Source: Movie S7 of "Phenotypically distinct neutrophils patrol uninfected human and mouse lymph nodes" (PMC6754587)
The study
The authors use flow cytometry, confocal imaging and intravital two-photon microscopy to ask whether neutrophils are found in lymph nodes without infection or injury, and, if so, where they are and how they behave.

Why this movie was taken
It is part of the work on neutrophils and lymph node vessels, here the lymphatic vessels. It is an intravital recording of a popliteal lymph node in a living mouse under homeostatic conditions. Neutrophils are GFP-labelled (green to yellow in the frames); lymphatic vessels are labelled with anti-LYVE-1, which is most likely the red channel, although the caption does not give the colours. It is not stated whether the neutrophils are the mouse's own (LysM-GFP) or were transferred intravenously. Single panel, 3D view in a box outline; Z stack 60 µm, scale bar 20 µm. The printed clock runs from 0 to 4 min 40 s, with about 17 distinct frames (roughly 17 s apart, inferred). A white arrow marks a cell of interest.

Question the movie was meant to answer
How do neutrophils, especially the one marked by the arrow, move and where are they relative to the lymphatic vessels over about 5 min?

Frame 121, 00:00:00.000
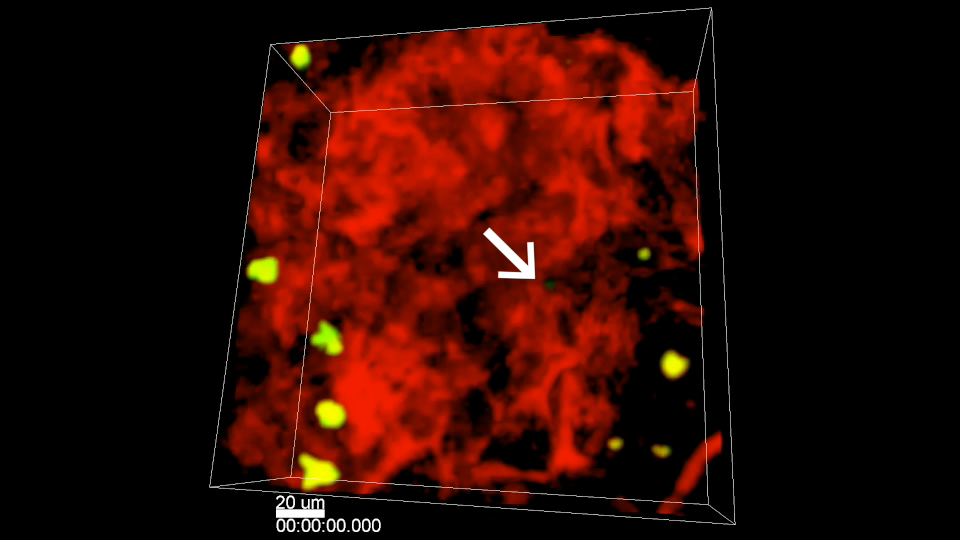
This popliteal lymph node, in a living, uninfected mouse, filters lymph through sinuses lined by lymphatic endothelium. Lymph enters through afferent vessels, percolates through the sinuses and leaves by efferent vessels. LYVE-1, a hyaluronan-binding receptor on this endothelium, marks the broad, perforated network filling much of the volume, with thinner strands near one edge; some LYVE-1-positive macrophages may contribute. In mouse nodes LYVE-1 is high on cortical, paracortical and medullary sinuses but absent from the subcapsular ceiling (PMC7204639), so this mesh is probably sinus rather than a single vessel. Neutrophils are classically seen as blood cells recruited to nodes by infection or injury, so the experiment asks whether they also patrol a resting node and use its lymphatics.

Neutrophils are already present, though sparse. Several bright cells about 10–15 µm across lie on or beside the network along one flank, and one lies with a few much smaller spots in a LYVE-1-poor region opposite. Some are rounded, while two have lobed or pointed outlines, which suggests active crawling, though one frame cannot show movement. The smallest signals may be partly captured cells or debris.

The arrowed cell is only a faint, small spot within the LYVE-1 network. It is probably deep, screened by endothelium, or just entering the imaged volume; whether it lies inside a lymphatic lumen, within the wall or behind it cannot yet be told.

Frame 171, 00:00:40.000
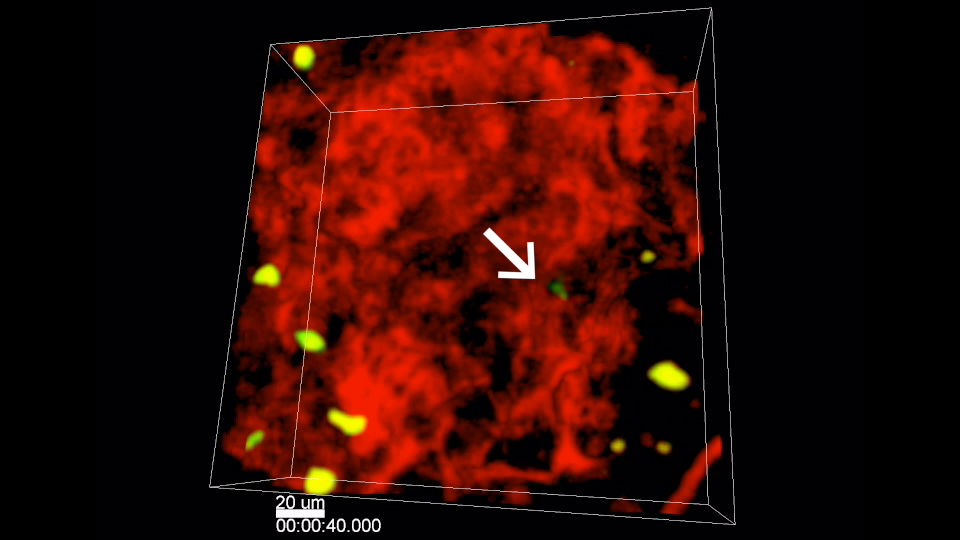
The neutrophils are crawling through the resting node, not just lodged there, which supports the earlier reading of the lobed outlines. Beside the densest LYVE-1 network, a rounded cell has stretched into a broad body with a narrow extension and shifted about 7 µm toward that network. Its lobed neighbour has become a compact oval and moved a similar distance the other way. These projected speeds, roughly 10 µm/min, fit amoeboid migration, probably actin pushing the front while myosin contracts the rear. Their opposing directions argue against shared lymph flow or tissue drift carrying them. A pointed cell at the end of the flank has drawn in its points and moved about 4 µm against the edge of the imaged volume, which may already cut off part of it. The cell in the LYVE-1-poor area has elongated, and a slender one has appeared at the flank.

The arrowed neutrophil is now larger, brighter and two-lobed, but its position has changed by only a few micrometres. It is probably emerging in depth, perhaps squeezing through a gap in the network; crossing of the lymphatic wall is not yet shown.

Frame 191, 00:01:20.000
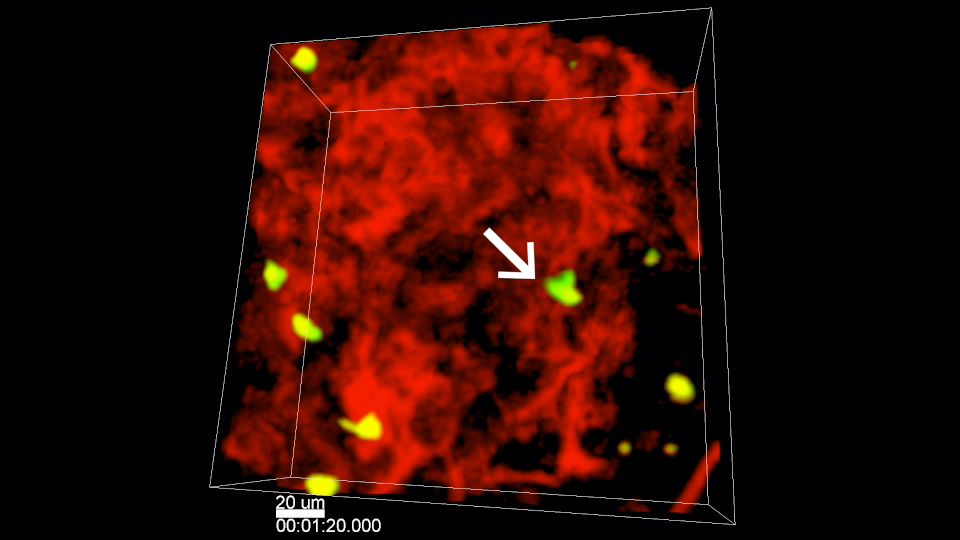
The arrowed neutrophil has brought most of its body into view through the LYVE-1 network. Within 40 s the faint spot has become a bright, angular cell about 15 µm across, still in nearly the same place. GFP synthesis or cell growth could not act this fast, so the cell has probably moved along depth, out from behind or between lymphatic endothelial cells. Its uneven, two-part outline would fit squeezing through a gap, but this projection cannot separate crossing the wall from crawling past it.

The neutrophil beside the densest network shows clear polarity: its broad body has advanced about 5 µm over the LYVE-1-positive region, trailing a thin tail. This is probably a uropod, pulled in by myosin contraction. The small spots have all shifted together by about 2.6 µm, which is tissue drift. Against that, the oval flank neutrophil has crawled about 7 µm, while the one ahead of it and the one at the far corner have moved little beyond the drift. Motile and nearly stationary neutrophils therefore share this flank. The slender cell has left view, and the cell at the volume's edge is now visibly cut off by it.

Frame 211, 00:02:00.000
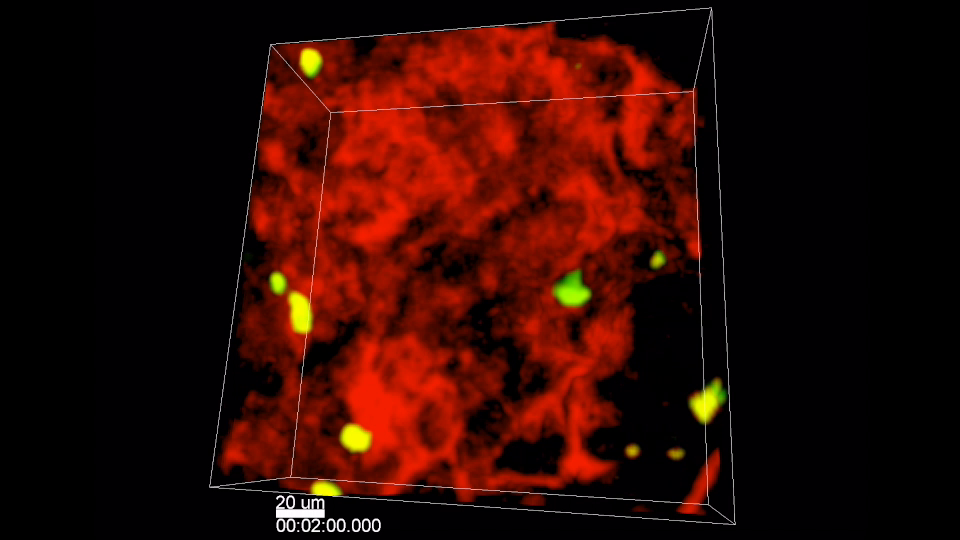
The arrowed neutrophil is reshaping almost in place while other neutrophils keep crawling. It has become a broad body with a dimmer, pointed arm, which is probably deeper or partly covered by LYVE-1-positive endothelium. Its shift of about 3 µm matches that of the small spots, so it has made little sideways progress of its own. It may be held in a gap or moving mainly in depth; crossing of the vessel wall is still unproven.

After allowing for drift, the neutrophil in the LYVE-1-poor area has moved roughly 9 µm, with a dimmer lobe on its advancing side, probably a leading protrusion. The oval flank cell has elongated and moved about as far, nearly reaching its smaller neighbour; this could be following or chance.

The cell beside the densest network has rounded up and shifted back toward its former thin extension, so my uropod reading is weakened: that process may have been an exploratory protrusion, or the cell reversed polarity.

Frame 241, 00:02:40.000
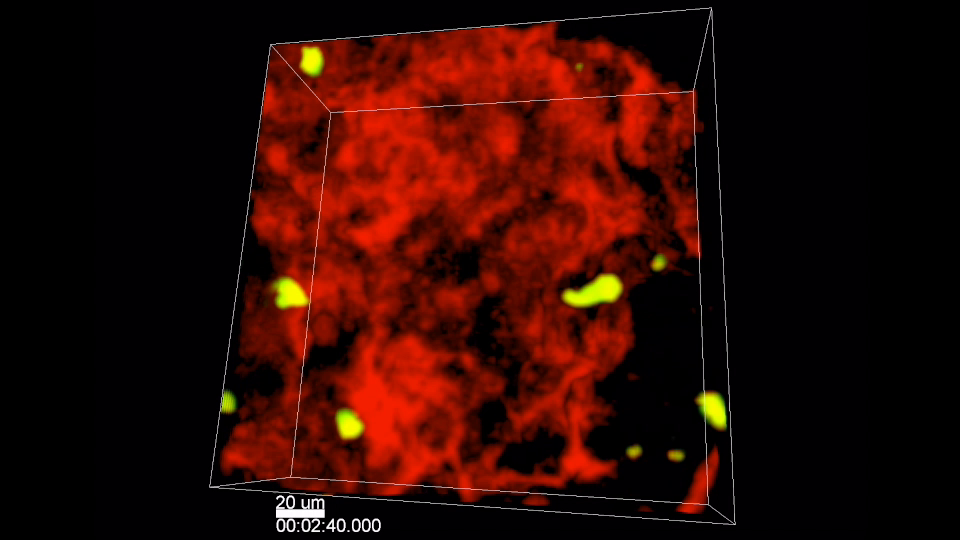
The arrowed neutrophil has switched from reshaping in place to travelling sideways. Its compact body has stretched to about 25 µm, with a broad end advanced roughly 13 µm toward the LYVE-1-poor region and a narrower end that has moved only about 4 µm. The small spots shifted by less than 1 µm, so drift cannot explain this. Actin-driven extension is probably outpacing rear retraction, as if the cell were pulling free of a constriction. It lies along a gap in the network: LYVE-1-positive tissue, which made up about four-fifths of its immediate surroundings, is now little more than half. It is also brighter and without its dim arm, so it is probably less screened by endothelium. That would fit passage through a gap, but lumen and outside still cannot be told apart.

The oval flank neutrophil has moved about 8 µm and now touches or overlaps its smaller neighbour. The cell beside the dense network has crept about 7 µm along its edge. In the LYVE-1-poor area, the neutrophil has lost its dim lobe and now meets the volume's edge, so the lobe may have been withdrawn or cut off. Neutrophils also cross the edges of this volume elsewhere: one at the flank has gone out of view, and another is just coming in.

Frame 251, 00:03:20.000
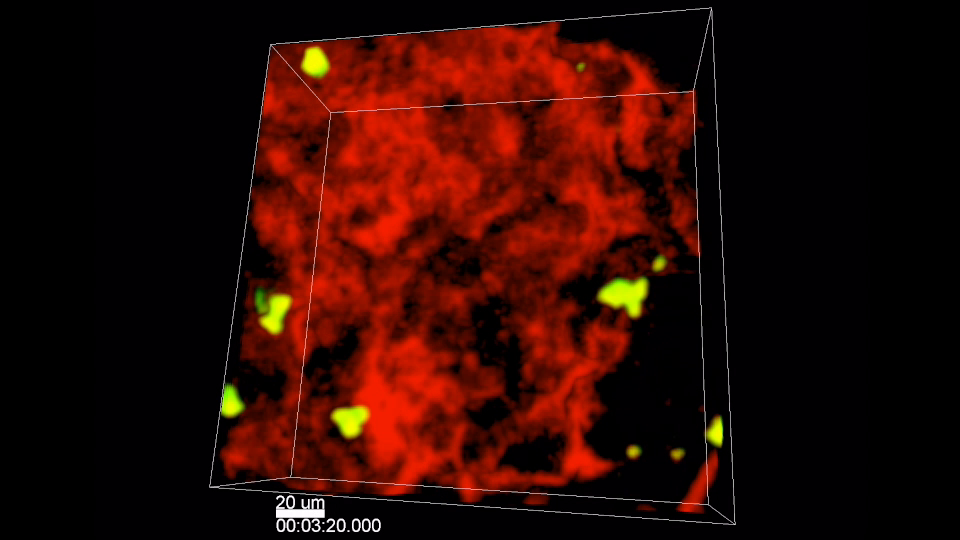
The arrowed neutrophil has pulled in its rear and is migrating steadily along, reaching the border where the LYVE-1 network meets the LYVE-1-poor region. Its trailing end advanced about 14 µm and its front about 11 µm, so the stretched body has shortened, as expected when myosin-driven rear contraction catches up with earlier extension. The small spots barely moved, so drift is excluded; the projected speed is nearly 20 µm/min. Its front has forked into two blunt lobes, probably competing actin-rich pseudopods probing routes along or away from the endothelial edge. Only about a quarter of its immediate surroundings is now LYVE-1-positive, so in projection it has come out of the network in which it first appeared. A cell leaving a lymphatic would look like this, but so would one crawling along the outside of its wall.

The neutrophil beside the dense network has become three-lobed with little displacement, probably probing too. At the flank, two neutrophils can be told apart again, a bright elongated one and a dimmer one lying side by side; which is which is uncertain, but they have not moved apart. The cell coming in at the flank edge has brought more of its body into the volume. Most of the neutrophil in the LYVE-1-poor area has passed beyond the volume's edge, so its flat side is not a real shape and its distance travelled cannot be measured.

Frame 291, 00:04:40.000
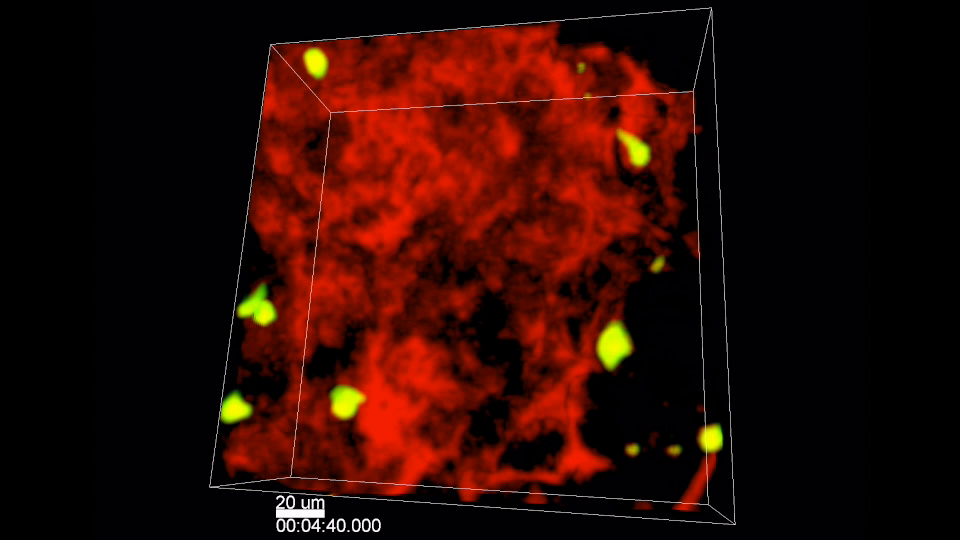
The arrowed neutrophil has turned sharply and now travels along the edge of the LYVE-1 network. Its forked front resolved first: by 4:00 the cell was a single elongated body along the border and had moved only about 8 µm. It then covered about 14 µm in 40 s as it shortened into a broad, pointed shape. One pseudopod probably outcompeted the other, letting actin and myosin realign along a new axis. A little under half of its surroundings is LYVE-1-positive, as expected for a cell on the border. The endothelium or its matrix may guide it there, though one turn cannot show that, and lumen and outside still cannot be separated. The LYVE-1 border near its path has drawn back by a few micrometres, which could be tissue deformation or a change in the depth sampled.

Another neutrophil emerged within the network, growing from a barely detectable trace to a small spot at 4:00 and then to a pear-shaped cell with a narrow tail, nearly 20 µm long. It probably came up from depth, as the arrowed cell did; the small spots kept their place and brightness, so depth drift of the whole tissue is an unlikely cause.

The neutrophil beside the dense network stretched toward it, then drew back, which fits probing. The two flank cells stayed side by side as the dimmer one brightened, so their contact has lasted across several time points. The neutrophil that came in at the flank edge has stopped advancing.

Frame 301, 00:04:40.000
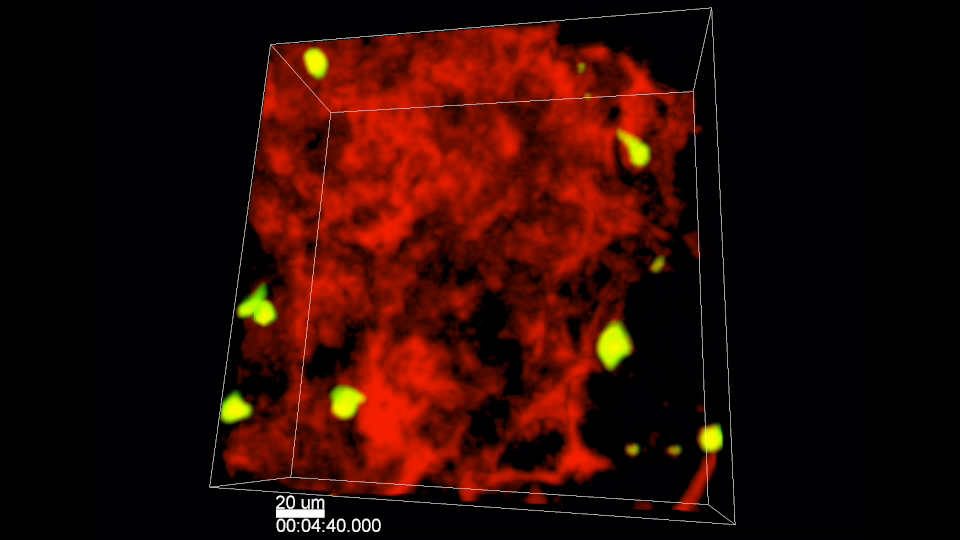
The neutrophils and lymphatic network did not visibly change, and the clock still reads 4:40. This is the same moment held at the end of the recording, so the stillness does not mean that the cells have stopped crawling.

Taken together, the movie shows neutrophils moving independently through an uninfected node. The arrowed cell came into view within the LYVE-1 network, reshaped nearly in place, then travelled to its border and along it, ending about 30 µm from where it first appeared after allowing for drift. This slow-then-fast sequence would fit release from a tight gap followed by faster crawling, probably driven by actin at the front and myosin at the rear. It could equally be a cell that first moved mainly in depth and then turned sideways.

The path out of the network fits exit from a lymphatic into the surrounding node, but without a visible lumen or wall that exit remains unproven.

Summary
Lymph percolates through this uninfected popliteal node along sinuses lined by lymphatic endothelium, here marked by LYVE-1. Sparse neutrophils were already present at 0:00 and crawled in different directions, so neither a shared lymph current nor tissue drift explains their movement. They repeatedly extended, rounded up and re-formed lobes, as expected of amoeboid migration, with actin probably pushing the front and myosin retracting the rear.

The arrowed neutrophil was a faint spot within the network at 0:00 and a bright, angular cell by 1:20, probably after moving in depth. It reshaped nearly in place until about 2:00, stretched to about 25 µm by 2:40, and reached the network's border by 3:20 with a forked front. By 4:40 it had turned and travelled along that border, about 30 µm from its start after allowing for drift. A second neutrophil emerged within the network by 4:40. Behaviour elsewhere was mixed: a flank neutrophil crawled more than 20 µm in the first 2 min, the one beside the densest network kept moving and reshaping but ended about 8 µm from its start, and others crossed the edges of the imaged volume.

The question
The movie answers this partly. It clearly shows motile neutrophils in and beside LYVE-1-positive structures in a resting node. The arrowed cell first appears within the network (0:00 to 1:20), elongates along a gap (2:40), reaches the border with the LYVE-1-poor region (3:20) and follows it (4:40), at projected speeds up to about 20 µm/min. LYVE-1-positive tissue falls from about four-fifths of its immediate surroundings (1:20 to 2:00) to about a quarter (3:20) and then a little under half (4:40). There are only eight time points, 40 s apart, and the arrow is gone by 2:00, so later identity rests on continuity of position.

The authors label this movie as a neutrophil entering the node from a lymphatic vessel, and the sequence fits that. But crawling past or over the endothelium looks the same in this projection. Lumen, wall and outside cannot be separated, so crossing or transport in lymph is not shown. Other work makes the point worth settling: neutrophils enter resting nodes through high endothelial venules, and a few are found in resting afferent lymph (PMC8393351), yet resting neutrophils injected into the afferent lymphatic of mice stayed mainly in the subcapsular and medullary sinuses (PMC8231499).

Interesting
First, the neutrophil at the far flank corner moved only about 7 µm overall, matching the small spots' drift, while others crawled. Some neutrophils may be adherent or resting. I am fairly sure of the difference, not of its cause. Longer drift-corrected tracking with integrin blockade would test it.

Second, the arrowed neutrophil changed from slow reshaping to fast travel between about 2:00 and 2:40. It may have been released from a tight gap, though a turn from depth to sideways movement is equally possible. Confidence is low. Faster, optically resolved 3D imaging with a basement-membrane label and lymph tracer would separate these.

Third, two flank neutrophils met by 2:40 and were still side by side at 4:40. This could be chance or early signalling between neutrophils; in damaged tissue, leukotriene B4 drives swarming (PMC7372224). Confidence is low, since identities became uncertain. Contact times could be compared with randomized tracks, with and without LTB4-receptor blockade.

